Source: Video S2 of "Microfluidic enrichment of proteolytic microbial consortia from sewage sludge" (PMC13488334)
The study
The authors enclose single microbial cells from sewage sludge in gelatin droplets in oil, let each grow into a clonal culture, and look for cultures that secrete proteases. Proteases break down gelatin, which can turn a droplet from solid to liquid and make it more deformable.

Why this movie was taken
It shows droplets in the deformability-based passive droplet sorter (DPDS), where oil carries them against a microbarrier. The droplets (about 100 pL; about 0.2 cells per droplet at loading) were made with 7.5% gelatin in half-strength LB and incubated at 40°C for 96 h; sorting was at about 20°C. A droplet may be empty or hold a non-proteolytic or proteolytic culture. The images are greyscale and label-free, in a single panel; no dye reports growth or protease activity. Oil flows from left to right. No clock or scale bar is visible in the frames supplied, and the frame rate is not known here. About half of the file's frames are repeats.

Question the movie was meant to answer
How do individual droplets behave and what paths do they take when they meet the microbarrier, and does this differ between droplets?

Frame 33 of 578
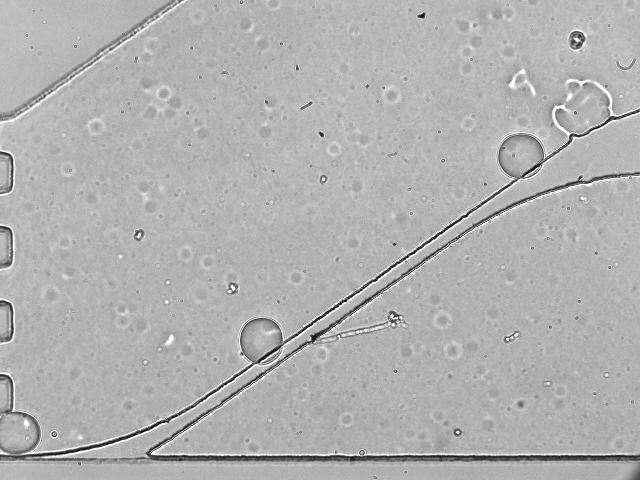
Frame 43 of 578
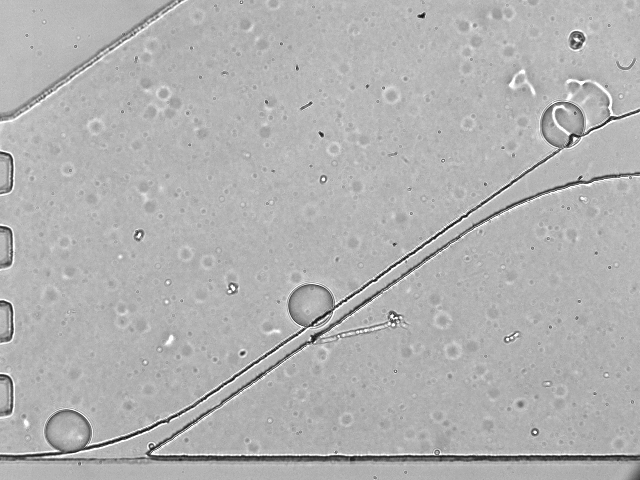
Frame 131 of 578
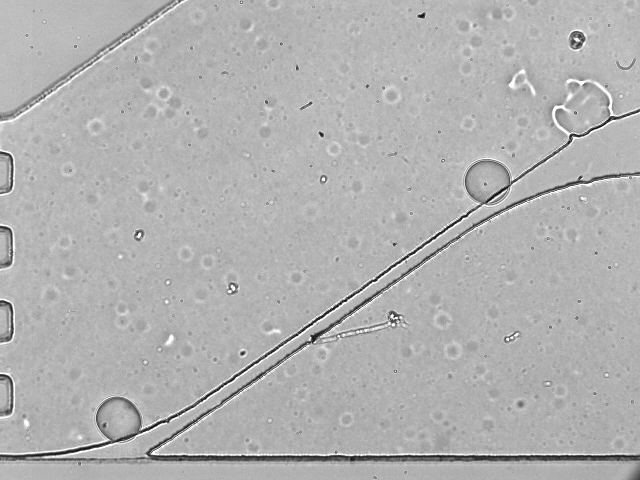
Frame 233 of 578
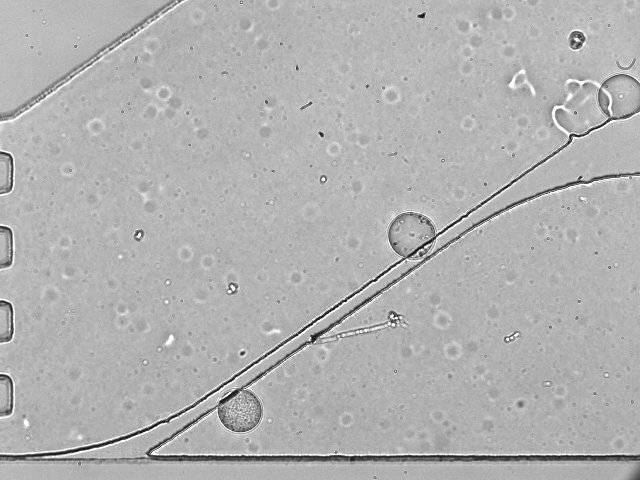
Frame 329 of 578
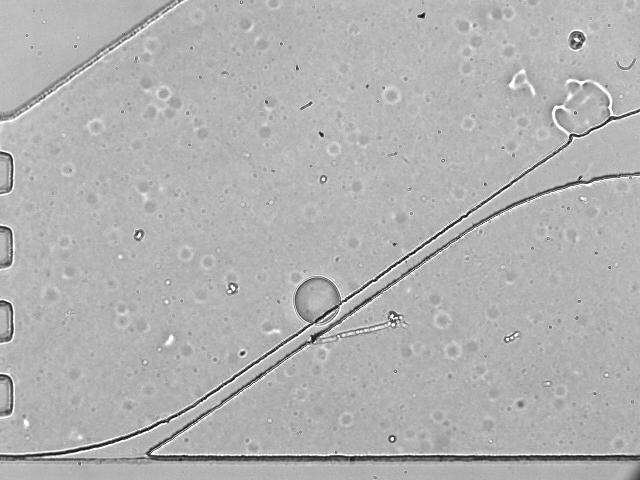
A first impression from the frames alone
The only full-sized droplet to cross is also the only one filled with fine, dispersed grains. Frames: fine grains fill this droplet and it crosses, whereas guided droplets with contents show separate clumps or patchy granules. Inference: effective proteolysis and dispersed dense growth may go together. Gelatin peptides could feed a larger population, proteolysis could remove matrix that holds aggregates, or fragments too short to re-gel on cooling could leave cells free. The grains might instead be precipitate or a gelatin breakdown product. If the link is real, texture could predict the sorting outcome without a dye. One crossing cannot establish it.

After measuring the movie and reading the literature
Only droplet that crossed held evenly spread grains
One of nine full-sized droplets tracked to the exit slipped under the barrier, and it alone was filled with fine, evenly spread grains, but the second movie's one liquid droplet holds loose threads instead and texture did not track softness among the solid droplets, so no general link is shown.

The tests that would settle the interpretation, a DNA stain, a protease assay and strain identity, cannot be run on this movie. The one that can, whether texture tracks softness across droplets, gave no reliable link.

What is seen is clear. Of nine full-sized droplets tracked to the exit, one crosses beneath the barrier. Of ten scored at entry, that one alone is filled with fine grains throughout (score 1.00, against 0.70-0.79 in three grown guided droplets and 0.33-0.40 in six clear or single-speck ones). Its size is normal, and the grain persists before, during and after crossing, so size, focus and squeezing do not explain it.

The generalisation is weak. With four visibly grown droplets, the crosser would be the most dispersed by chance one time in four. In Video S1, one of eight grown droplets is liquid (width/height 1.80 against 1.02-1.13), and it holds loose threads; none of the eight holds fine even grain. Two of the seven solid ones are as widely filled as the liquid one. Among solid droplets in S1, texture and deformation are unrelated or opposed. In the main movie the guided droplets show a positive trend for area that falls away without one droplet. That droplet has patchy contents, rides deeper and moves more slowly; partial softening is a guess, and a satellite near it may affect its outline.

The reader proposed that proteolysis frees cells from a matrix. The droplets grew at 40 C, where gelatin is melted (established knowledge), so no gel caged cells during growth. The simplest account is that growth habit differs between strains and this liquefying strain grows as separate cells. Another paper reports E. coli clumping in droplets in one medium but not in LB. A physical route is possible: concentrated polymer can push bacteria together, and clumps disperse when polymer is diluted. Cutting gelatin might act alike, and two of two liquid droplets lack compact clumps, but this is untested.

The source text reports that liquid, proteolytic droplets cross and does not relate texture to path in the parts read. Its figures could not be opened. The earlier sorter paper is the nearest known work. What remains new is a coincidence in one droplet. Scoring texture blind in the grown droplets of the authors' 5,666-droplet recordings, against aspect ratio, would decide it.

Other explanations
1. Proteolysis itself disperses the culture (about 18%). Intact gelatin could clump cells by depletion; cutting it would weaken that. For: depletion aggregates disperse when polymer falls (PMC9243289); 2 of 2 liquid droplets lack compact clumps. Against: two of seven solid S1 droplets match or exceed the liquid one in occupancy (0.69 and 0.74 against 0.70) and one nearly matches its evenness (0.21 against 0.23).
2. Peptides feed a larger population (about 10%). For: d6 has the most contents. Against: the S1 liquid droplet is not unusually full.
3. Precipitate or gelatin breakdown product (about 10%). Not excluded without stain; against: the S1 liquid droplet is clear between its threads.
4. Softening without proteolysis, or a sorting false positive (about 7%). The paper gives about 10% possible false positives on plates.
5. Small size, focus or compression: rejected.

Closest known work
Nearest: PMC11465220 (opened by keyword), the same sorter, gelatin and 40 C incubation with P. aeruginosa and E. coli. Liquid droplets cross and solid ones do not; above 100 pL many positives fail to cross. What is left as new is only the coincidence of texture and path, in one droplet.
PMC12285256 (opened by keyword): E. coli aggregates in droplets in casitone medium but not in LB; protease is read by fluorescence. Same: growth form in droplets varies. Differs: no deformability or texture-protease link.
PMC9243289 (opened by keyword): polymer depletion aggregates bacteria and dilution disperses them; PEG, mucin and DNA, not gelatin or protease.
PMC4664638 (opened by keyword): colonies in agar or gelatin, treated as neutral, unmodified matrices.
PMC12612114 (opened by keyword): label-free reading of cell shape in droplets, no enzyme activity.

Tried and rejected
Texture against softness, the test the link needs. S1, seven solid grown droplets: Spearman of width/height with occupancy -0.18 (p 0.70), evenness -0.71 (p 0.07, the wrong direction), weakest-sector contrast -0.46 (p 0.29). All eight with the liquid one: 0.17, -0.14, -0.12. S2, nine guided droplets: occupancy with depth 0.42, duration 0.53, area 0.62 (p 0.08); weakest-sector contrast with area 0.67 (p 0.05). Without d8 the area correlations are 0.52 and 0.55 (p 0.16 or more), and six comparisons were made. So no reliable graded link.
S1 evenness first looked clearest in the liquid droplet (0.33 against 0.09-0.25); with satellites removed and a fixed window it is 0.23 against 0.10-0.21, so that lead is dropped. S1 width/height up to 1.33 in solid grown droplets was inflated by satellites.
Small size, focus and compression rejected. Internal-flow test of liquidity inconclusive. Raw contrast SD does not single out d6; the dark-pixel fraction does (0.41 against 0.22-0.33).

